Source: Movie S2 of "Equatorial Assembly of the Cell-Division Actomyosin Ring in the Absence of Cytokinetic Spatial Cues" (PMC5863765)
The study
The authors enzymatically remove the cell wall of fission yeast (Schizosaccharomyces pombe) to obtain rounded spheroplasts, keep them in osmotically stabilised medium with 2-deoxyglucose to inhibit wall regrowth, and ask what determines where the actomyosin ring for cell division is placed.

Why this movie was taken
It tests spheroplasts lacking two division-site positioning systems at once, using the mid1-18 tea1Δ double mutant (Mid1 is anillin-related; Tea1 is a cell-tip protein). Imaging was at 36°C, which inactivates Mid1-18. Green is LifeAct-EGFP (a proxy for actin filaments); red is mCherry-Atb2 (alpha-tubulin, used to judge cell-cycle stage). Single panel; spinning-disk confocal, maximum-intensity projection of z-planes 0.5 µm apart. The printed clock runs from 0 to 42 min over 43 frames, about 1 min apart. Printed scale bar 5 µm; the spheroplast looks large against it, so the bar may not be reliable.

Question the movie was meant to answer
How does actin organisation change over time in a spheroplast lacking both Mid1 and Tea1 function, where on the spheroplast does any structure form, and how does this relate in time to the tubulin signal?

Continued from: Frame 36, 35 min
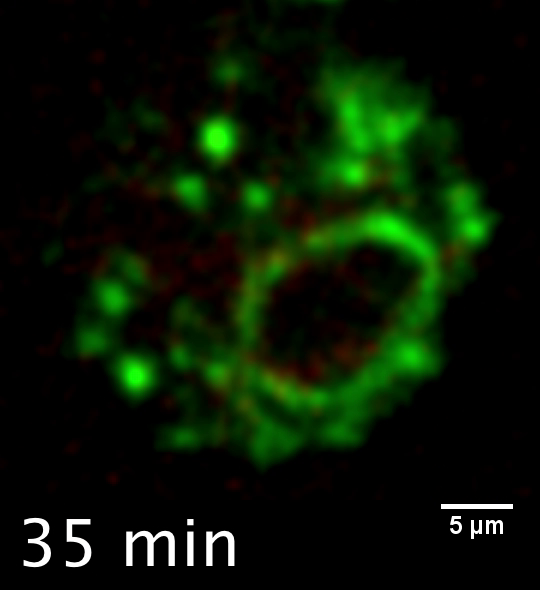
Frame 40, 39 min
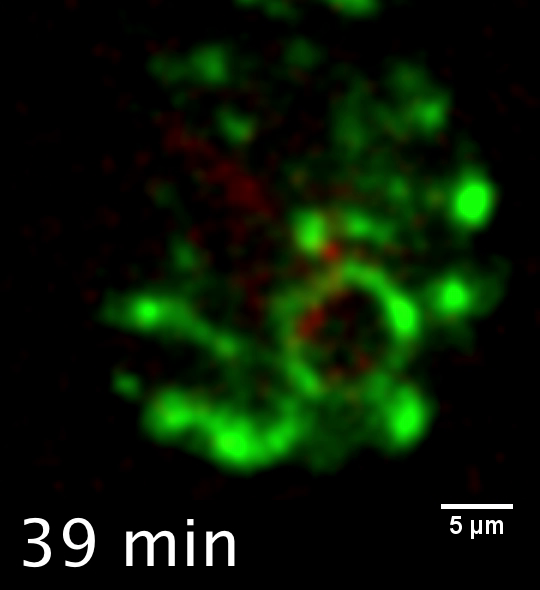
The ring has resumed constricting: its diameter falls by about a third in four minutes, in both directions, and it regains a rounder outline. Every minute contributes, with about a tenth lost in the last one. Including the apparent stall at 33 to 35 min the average is slower than before, but the resumed pace matches the earlier one, so the oval was probably a temporary distortion or a brief pause. Myosin II remains the likely driver.

The cable withdraws from cortical actin on every side, but further on the side facing the broad field of LifeAct puncta, so closure is off-centre. The cell's outline hardly changes, and the face-on view still cannot separate furrowing from sliding.

A strand touching the ring at 38 min is gone by 39 min, and the cable is now uneven, faintest toward the near margin. Tubulin traces much of the small ring at 36 min and persists as patches on and inside it to 39 min. A new diffuse band points toward the ring from the far cytoplasm, possibly microtubules extending from it.

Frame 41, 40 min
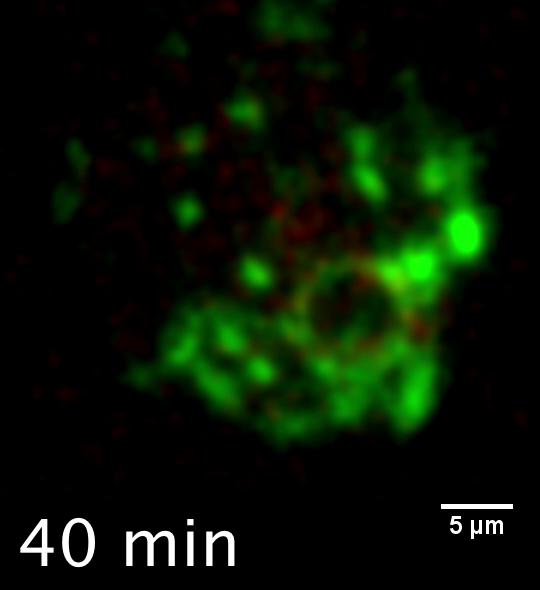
The ring is still present, and its outline is slightly smaller, by somewhat under a tenth. Where nothing overlies it, LifeAct shows a thin, faint circuit around a clear opening, but its typical brightness around the ring is no lower than at 39 min. What has gone is the brightest clump on the cable. In walled cells, rings shed actin as they constrict, but this minute does not show a general loss of ring actin, and the blurred edge makes the size change uncertain.

A bright mass now abuts the ring from outside. Actin around the near side has changed from thick clumps to a broad field of patches and strands that merges with the ring, probably cortical actin turning over around it.

Tubulin no longer forms spots inside the ring; instead a weak signal follows most of the cable around a dark centre, strongest beside the abutting actin mass. The diffuse band of 39 min has dispersed. Post-mitotic microtubules that extend away from the ring grow and shrink rapidly in walled cells (PMC10047812), so that loss is compatible with a live array.

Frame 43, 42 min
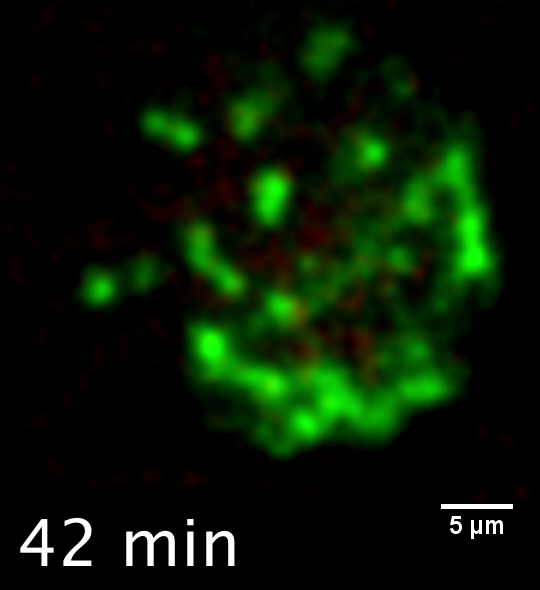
The spheroplast loses its recognisable actin ring abruptly, without visible closure. At 41 min the cable is still a round circuit with an opening no smaller than at 40 min, so the slight shrinkage I read then is not supported. By 42 min LifeAct reports only a faint mesh and scattered spots where the ring lay. The earlier constriction was far too slow to close that opening within a minute, so the ring probably broke or disassembled, perhaps after detaching from unwalled membrane. Rapid cell rolling remains possible, and this last frame offers no later check.

Cortical patches stay bright, arguing against general actin loss or bleaching. Tubulin at 41 min forms a diffuse band beside the ring and a patch on it, then scatters at 42 min as the ring disappears. Tubulin had followed the cable, in changing patches, from 18 to 41 min, so losing both together fits microtubules that depended on the ring, though the whole structure could also have rotated.

Overall, without Mid1 and Tea1 function, actin still formed a ring as the spindle signal waned, and the ring shrank off-centre. No separation into two cells is visible.

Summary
Fission yeast divides with a ring of formin-built actin filaments, pulled together by myosin II and normally positioned by Mid1 and Tea1. In this spheroplast without either function, actin began as scattered puncta, probably endocytic patches. Tubulin brightened into a spindle at 1–2 min, which extended from 11 min into a long curve along the cortex by 14–15 min. Actin arcs appeared at 13–15 min and joined into a closed ring by 17 min, as the spindle signal faded. The ring's long axis spanned about nine-tenths of the cell's width.

The ring shrank from the start: its mean diameter was about a tenth smaller by 22 min, a little over half the 17 min value by 30 min and, after an apparent stall at 33–35 min, roughly a third by 39–41 min. Tubulin lined parts of the shrinking ring from 18 to 41 min, changing shape each minute. This resembles the dynamic post-anaphase microtubules that line the ring in walled cells (PMC10047812). At 42 min the ring was no longer recognisable. The face-on view cannot separate furrowing from sliding along unwalled membrane, and no separation into two cells was seen.

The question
The movie answers partly. Actin clearly reorganises from puncta (0 min) through arcs (13–16 min) into one closed ring (17 min), so neither Mid1 nor Tea1 function is needed for ring assembly in this cell. The ring first spans nearly the full cell width (17 min), so it forms at or near the equator, the largest circumference. It is slightly off-centre then and more so by 22 and 30 min. Its depth in the cell is not visible in projection. It closes about 16 min after the spindle brightens, some six minutes after spindle extension begins, and as spindle tubulin fades, which fits late mitosis. Other spheroplasts in this study (Movie S1 and the DMSO cell of Movie S4) look similar: a long spindle bends along the cortex, and a large ring forms alongside it and ends up off-centre. Exact mitotic stage, general frequency and the positioning mechanism cannot be judged from one cell.

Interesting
1. The spindle lay largely in the image plane at 12 min, yet the ring appeared tilted only moderately from face-on minutes later. The ring plane may therefore not be perpendicular to the spindle, suggesting cell geometry outweighs spindle direction. Confidence is low, because the cell may roll and the long spindle bends around the cortex. Three-dimensional imaging with pole-body and fixed cortical markers would test it.

2. The ring drew away from cortical puncta unevenly, with little change in cell outline. This may be sliding of a weakly anchored ring toward one side. Confidence is moderate for off-centre movement and low for sliding. Side views with a membrane marker, and wall regrowth without 2-deoxyglucose, would separate sliding from furrowing.

3. The open ring vanished between 41 and 42 min while cortical patches stayed bright, and the tubulin beside it scattered at the same time. The ring may have broken or disassembled under tension. Confidence is low, because this is the last frame and rolling is possible. Faster, longer imaging with a myosin marker, plus laser cutting of rings, would help.

